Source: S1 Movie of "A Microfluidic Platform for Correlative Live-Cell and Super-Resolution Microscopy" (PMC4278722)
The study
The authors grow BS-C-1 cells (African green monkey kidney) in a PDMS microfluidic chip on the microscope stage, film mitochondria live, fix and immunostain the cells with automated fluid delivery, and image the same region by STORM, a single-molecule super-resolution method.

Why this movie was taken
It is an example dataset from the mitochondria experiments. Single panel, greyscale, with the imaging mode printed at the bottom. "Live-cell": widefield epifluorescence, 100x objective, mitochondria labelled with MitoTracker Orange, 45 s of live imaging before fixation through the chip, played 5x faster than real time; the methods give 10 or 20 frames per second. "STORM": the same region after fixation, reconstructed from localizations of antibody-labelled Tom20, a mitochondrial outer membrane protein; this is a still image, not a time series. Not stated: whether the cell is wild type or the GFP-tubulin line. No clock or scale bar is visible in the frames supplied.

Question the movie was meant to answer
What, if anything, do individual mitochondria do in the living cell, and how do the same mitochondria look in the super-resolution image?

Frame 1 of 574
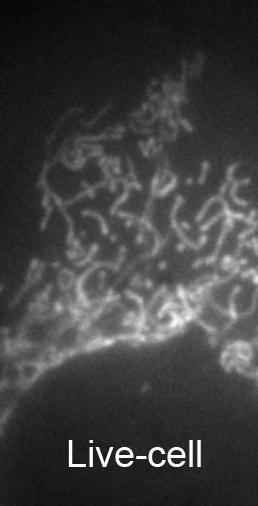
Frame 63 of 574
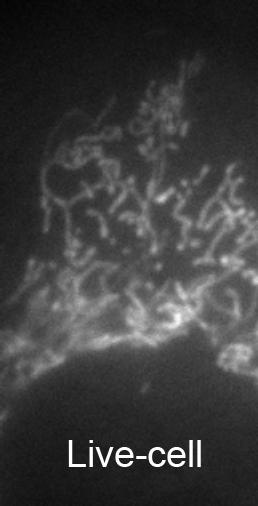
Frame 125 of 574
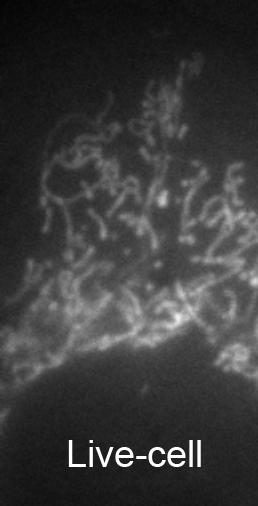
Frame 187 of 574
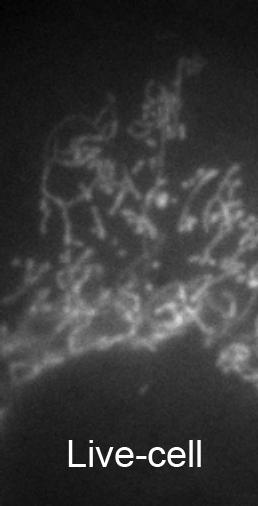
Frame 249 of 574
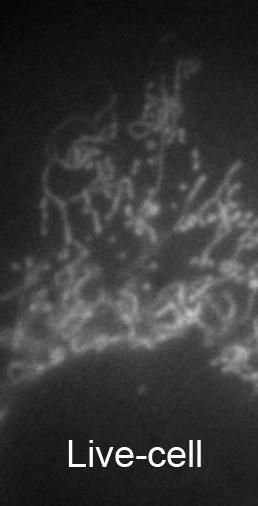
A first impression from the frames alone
A small mitochondrion is pulled out on a thread, recoils, is pulled again, and travels back once the thread disappears. Seen: outward travel with a faint strand behind, partial slip back, a second excursion, strand loss near frames 160-163, then return to the central tubule by frame 187. Established: KIF5B can draw thin tubules from mitochondria, and thin tubules can disconnect. Inference: an elastic membrane tether held a motor load, and the cargo reversed after the tether was lost. The unusual part is the reversal. Recoil alone should not carry the organelle back once the thread is cut, so a second, probably dynein-driven or still-tethered, phase is implied.

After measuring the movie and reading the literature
Mitochondrion keeps returning after its thread fades
In one living monkey kidney cell, one small mitochondrion was drawn out twice on a thin thread from a larger one, turned back while the thread was still visible, and kept travelling back at a fairly steady speed after the thread could no longer be seen.

Mitochondria in cultured cells are often drawn into thin tubules by microtubule motors; the tubules then retract, fuse with a neighbour or break. Here one small mitochondrion, in one cell, appears to be pulled, slip, be pulled again and return. Nothing in the movie marks microtubules, ER or motors, so the mechanism cannot be tested here.

At full frame rate the event is real. A dim body leaves the central tubule at about frame 76, trailing a faint strand that reaches both the body and the tubule. It goes out 2.9 um, slips to 1.4 um in 1.3 s, goes out again to 3.7 um by frame 152, and comes back. The slip fits a slowing exponential with a 0.6 s time constant. During the second return the strand brightens as it shortens, as a drawn-out membrane tube should, although its near half did not dim during the first lengthening. The parent tubule bowed by about 0.4 um during the second pull and straightened afterwards, but did not relax in the first slip, so it supports load in one return of two.

The first reader's order needs correcting. The body turned back at frames 152-153 with the strand visible, and covered about 1.5 um before a gap opened beside it at frames 160-161. The stub shrank into the parent by about frame 164. The loss came during shortening, not at greatest stretch. A strand of similar length was detectable about 8 s earlier and the body stayed in focus, so short length or focus does not explain the loss.

Afterwards the body kept moving for 2.5 s at about 0.9 um/s, curving away from the old anchor to a lower point on the central tubule, while a nearby dot stayed within a pixel. If the thread had truly parted, another force is needed; an inward motor is the simplest inference. Against this, one slowing exponential fits frames 154-170 better than one straight line, and my search for hidden threads is weak. An undetected thread therefore keeps about one chance in five.

The passages read in the paper do not describe this. Fig 4 shows the same cell as stills about 30 s apart, with arrows on other mitochondria, and organelles with several behaviours were excluded. None of the four other movies could test recurrence.

The parts are known: tubulation with retraction (PMC7478960), and tubules that either retract or disconnect (PMC10998583). What is left is one example of retrieval, loss of the thread and continued return in sequence: a new case of a known kind.

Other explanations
1. Thread persists below detection, or another runs to a lower point, and the whole return is retrieval (about 22%). For: widefield and one dye that may not fill the thinnest tubes; single relaxation fits 154-170; the curved-path search missed a thread that should have been there at 112-124. Against: the stub visibly separates and shrinks; a same-length thread was visible about 8 s earlier; speed does not decay from 163 to 178; path leads away from the anchor.
2. Inward motor wins from frame 152 and the thread shortens passively, then breaks. This is a variant inside the 60%, about one third of it; frames 153-160 cannot separate it from elastic retraction (AIC -32 for both shapes).
3. Carried by a moving microtubule, ER tubule or local flow (about 10%). For: the parent tubule also moves left, about 6 px, in frames 158-182. Against: the body moves about 36 px and a nearby dot <=1 px net.
4. Identity swap with the neighbour touched at about 126-158 (about 5%). For: flux up about 27%. Against: body followed at full rate with the thread leading to it; absorbed thread, brief fusion or neighbour light could also raise flux.
5. Focus, drift, spliced frames or bleaching (about 3%). Against: body and parent stay sharp while the thread goes; drift and repeat checks are clean.

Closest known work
Nearest, opened: PMC10998583 (PNAS 2024), tail-autotomy fission in COS-7 and other cells. Same: body with thin thread, pulling force, retrieval, disconnection at the body-tubule junction or within the tubule (19.5% of tubules disconnect, the rest retract). Differs: in the passages read, retrieval and disconnection are alternative fates, and speed and direction of a fragment just after disconnection are not given. Left as new: 1 event in which retrieval begins, the thread is lost, and the return continues.
Opened: PMC7478960 (Nat Commun 2020), KIF5B-driven dynamic tubulation with thin tubules extended and retracted. Differs: about nucleoid transport; passages read do not describe break then return.
Not opened, abstract only: PMC10011603, TRAK adaptors with kinesin-1 and dynein in bidirectional mitochondrial transport, which makes reversal ordinary; PMC3359327, paired fusion and fission in HeLa and MEF cells.
The original KIF5B tubulation paper did not come up in search and was not read.

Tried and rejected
Exponential fits to the post-loss phase ran to the 50 s limit, so no recoil time can be given there. A single exponential over 154-170 fits better than a single line (AIC -71 against -61; path length -86 against -66), which counts against a sharp two-phase split; it was not compared with a two-phase model. Curved-path search for a hidden thread is insensitive when the thread is short or dim, so it is only weak support. Tubule bowing as a force gauge failed in the first slip and overshot after the second. Flux rise after neighbour contact does not decide between absorbed thread, brief fusion and stray light. STORM check of the break site was not possible. No further tool calls remain for new tests.

